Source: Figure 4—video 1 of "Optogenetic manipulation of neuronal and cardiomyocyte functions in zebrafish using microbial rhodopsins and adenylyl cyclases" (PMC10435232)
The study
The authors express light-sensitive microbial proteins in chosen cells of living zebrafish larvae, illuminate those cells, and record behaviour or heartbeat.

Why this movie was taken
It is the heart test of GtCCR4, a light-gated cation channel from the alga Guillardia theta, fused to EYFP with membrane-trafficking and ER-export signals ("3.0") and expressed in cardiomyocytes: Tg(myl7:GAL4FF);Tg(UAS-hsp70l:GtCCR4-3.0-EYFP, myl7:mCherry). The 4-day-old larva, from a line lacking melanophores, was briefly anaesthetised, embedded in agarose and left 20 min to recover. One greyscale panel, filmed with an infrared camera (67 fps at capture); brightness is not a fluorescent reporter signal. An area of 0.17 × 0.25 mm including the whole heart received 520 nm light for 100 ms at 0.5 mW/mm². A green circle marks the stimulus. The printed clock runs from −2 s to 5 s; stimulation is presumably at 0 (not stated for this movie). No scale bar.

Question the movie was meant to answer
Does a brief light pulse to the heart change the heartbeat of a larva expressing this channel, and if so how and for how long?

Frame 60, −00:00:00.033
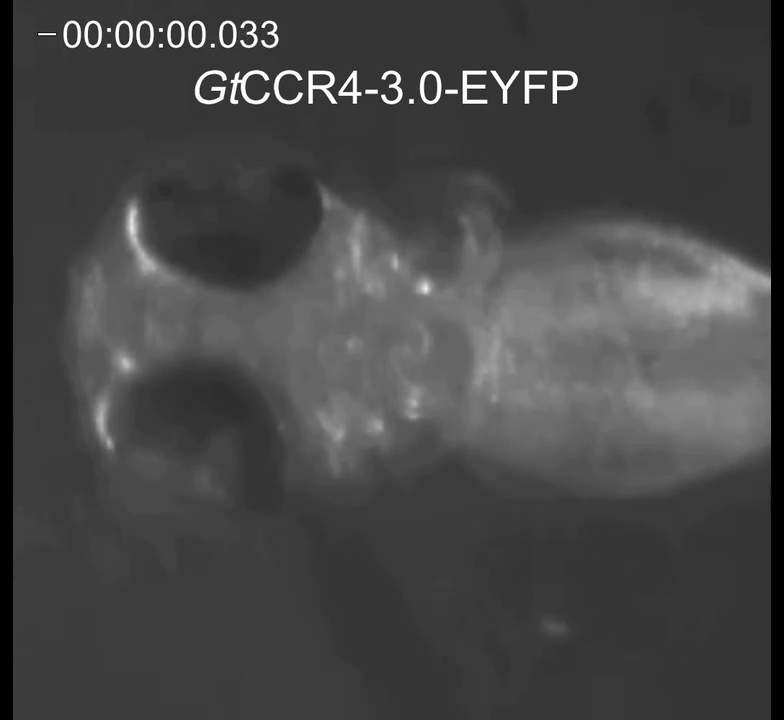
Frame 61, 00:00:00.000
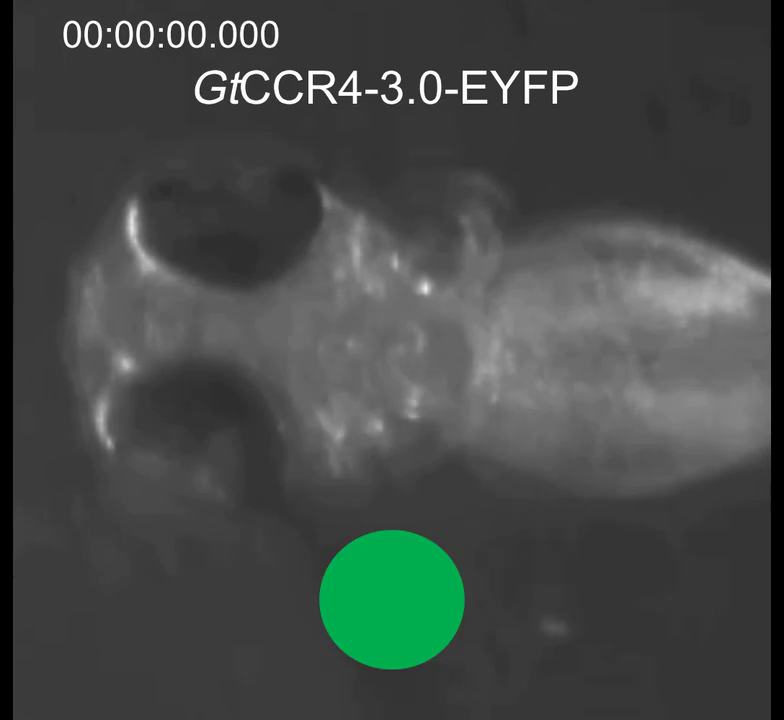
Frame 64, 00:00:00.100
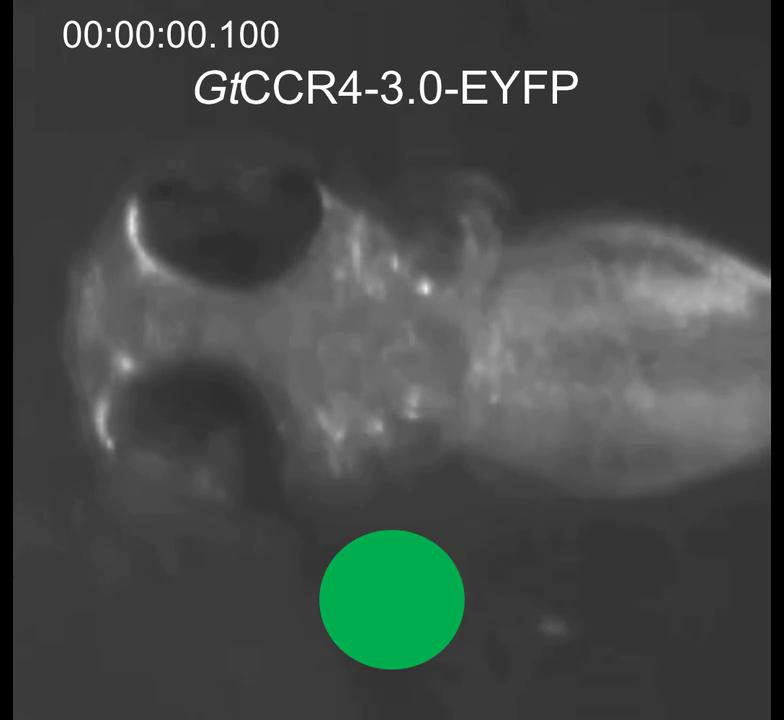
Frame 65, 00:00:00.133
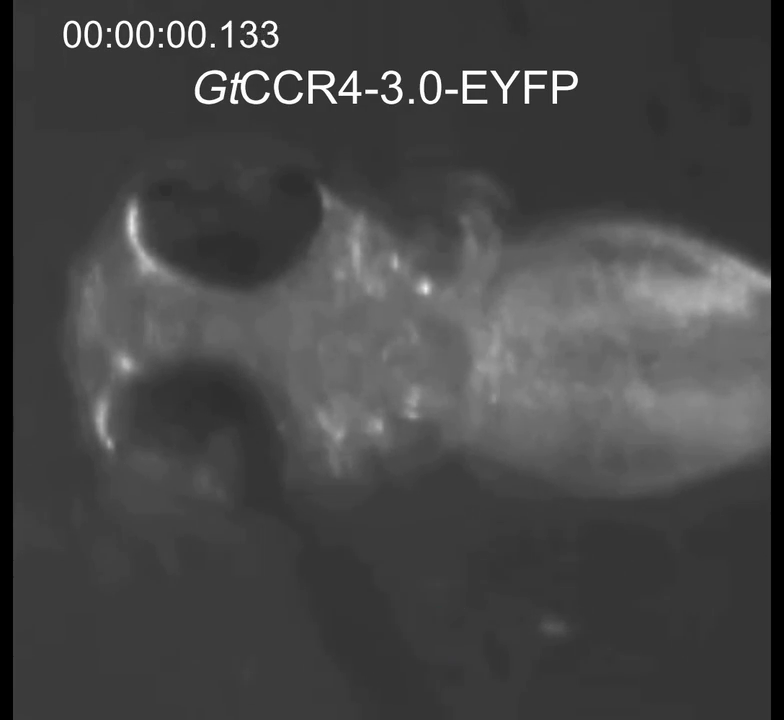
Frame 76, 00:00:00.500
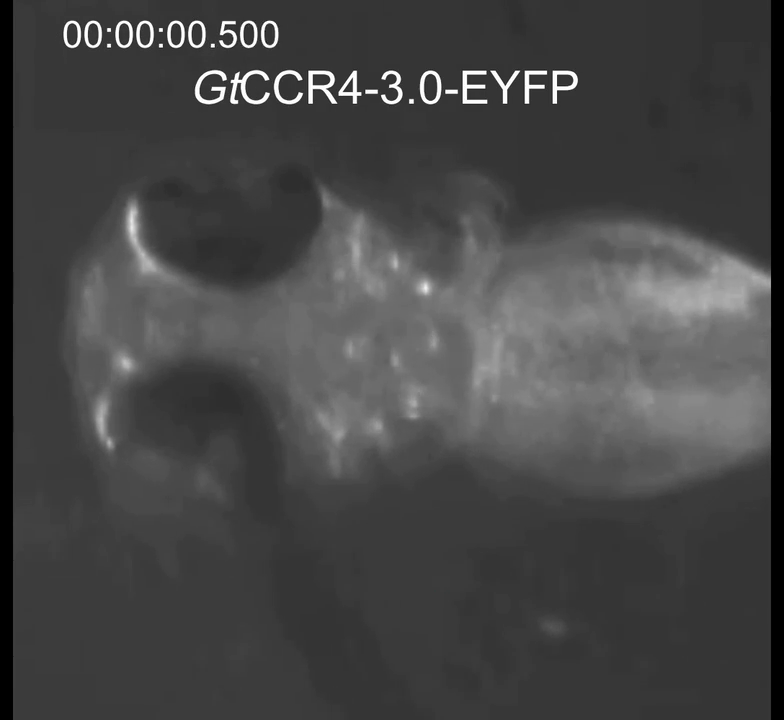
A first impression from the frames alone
One beat is lost but the old schedule nearly survives: an almost fully compensatory pause although the whole heart was lit. Seen: the last beat before and first after the pulse begin 0.63 s apart, about 2.1 cycles of 0.29 s. The returning beat is only about 0.04 s, roughly one frame, behind the old schedule. Established: a pause close to two whole cycles around an extra beat is the classic sign of a pacemaker that kept its own timing, whereas a reset pacemaker generally gives a different interval. Inference: inflow pacemaker cells may have been little affected, for example through weak myl7-driven expression or entrance block, while working muscle was refractory. One trial cannot exclude a reset whose recovery happened to last about one and a half cycles.

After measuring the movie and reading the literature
One skipped heartbeat after light; clock unproven
In the one movie of this kind, a brief light flash made a fish larva's heart miss one beat and restart close to, but measurably later than, its old schedule, and this single trial cannot tell whether the pacemaker kept time or was reset.

The test that would decide this, a flash given at many phases of the cycle in one larva, cannot be run here: there is one pulse in one GtCCR4 larva. Nor is there a pacemaker signal, a repeat or a non-expressing movie. The only other clean heart trace goes against the reading offered.

What is seen is firm. The bright midline arc makes a fast stroke and slower return every 0.292 s. The stroke begun at -0.154 s relaxes during the light; the arc then creeps until about 0.45 s, and the next stroke comes at +0.473 s. The gap is 0.627 s, 2.15 cycles. The first reader's numbers stand.

The meaning is less secure. The return is 0.041 s later than the old schedule predicts, with prediction error about 0.006 s, and the gap is longer than 19 of 19 ordinary two-beat gaps in the movie (summed). Later beats drift further from the old timetable. A compensatory pause classically surrounds a premature beat, and none is visible, though excitation without movement cannot be excluded. A return set by anything else would fall this close to some slot 28% of the time.

Across five other heart movies, each a different channel, none gives a secure repeat. In CrChR2 a beat arrives on time at 0.012 s, then the next comes after 1.84 cycles, 0.051 s early. An untouched pacemaker should not readily deliver an early beat, so this one movie speaks for reset there, not necessarily here. CoChR (3.08 cycles) and one reading of GtACR1 (4.97) lie near whole cycles and favour the protected clock, but their strokes are uncertain. ChrimsonR may not have lost a whole beat, and KnChR was irregular before the light.

Weak promoter activity is an uncertain escape route: a myl7 reporter labels the zebrafish sinoatrial ring, though this GAL4 line was not examined.

The paper plots the pause in Figure 4B, averages it in 4C, shows none in control siblings in Figure 5A, and gives resumption as 418 +/- 91 ms. It proposes depolarisation with calcium rise or depolarisation block, untested for GtCCR4 calcium. No phase analysis appears in the passages read. Related opened work shows depolarised arrest in zebrafish hearts with GtACR1 and phase response curves in human heart-cell spheroids.

The missing beat is real and ordinary for this experiment. The protected pacemaker remains possible, about 20%, for this trial only. The authors' six trials per fish might settle it if return interval were plotted against phase.

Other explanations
1) Pacemaker kept time while muscle was blocked, with a late return through slowed conduction (about 20%, including rival 2). For: only 0.14 cycle late; the first two later intervals resemble the old cycle; CoChR (3.08 cycles) and one GtACR1 reading (4.97) are also near whole cycles. Against: lag about 7 SE; CrChR2 returned early; 28% chance of a match this close; later phase slips. 2) A compensatory pause around a light-evoked extra beat (about 5%). For: light-gated depolarisation can evoke beats (GtACR1). Against: no premature stroke; only excitation without movement could rescue it. 3) Timing artefact of 30 fps resampling or codec (about 5%). For: codec jumps, 33 ms frames, a lag near one frame. Against: separate readouts agree, pre-pulse jitter is 5 ms, and the pause is visible directly. Remaining about 5%: other causes, such as a stretch or heating effect on the pacemaker, untested.

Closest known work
Nearest opened: PMC10435232 (source, passages and figures): same movie, arrest and resumption times; left over is only the phase of the return against the old rhythm, one number from one trial. PMC6304430 (opened, passages): GtACR1 in zebrafish heart; prolonged light arrests cells depolarised and transient pulses elicit action potentials in spontaneously beating hearts; different channel and question; no compensatory-pause passage was returned by the search. PMC12900431 (opened, passages): optogenetic phase response curves in human stem-cell heart spheroids; the right test in another system. PMC8919049 (opened, passages): myl7:eGFP marks the zebrafish sinoatrial ring. PMC3473062 and PMC8733579: search results only, not opened. Arrenberg et al. 2010: seen only as cited in checks (light on pacemaker slowed the heart, on AV canal blocked conduction); not read.

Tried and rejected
Right-arc 30% threshold gave a 0.746 s return and right-arc 50% gave 0.400 s (0.025 s early), because the slow creep crosses or stays above them; the left-spot 30% fit counted 8 pre-pulse crossings and gave a useless SE of 0.11 s. These are three of nine readout-threshold pairs; the other six agree. A brightening near the heart at frames 62-64 as a marker of actual light time: small and within ordinary variation or codec effects, so the printed marker is time zero. Phase tests in ChrimsonR, CoChR and KnChR: too noisy or irregular. Literature searches on compensatory pause, reset and light found no zebrafish report of it; coverage is openly licensed titles and abstracts. Could not be run: pulses at many phases, a second GtCCR4 trial, a non-expressing control movie, and voltage, calcium or EYFP at the pacemaker.

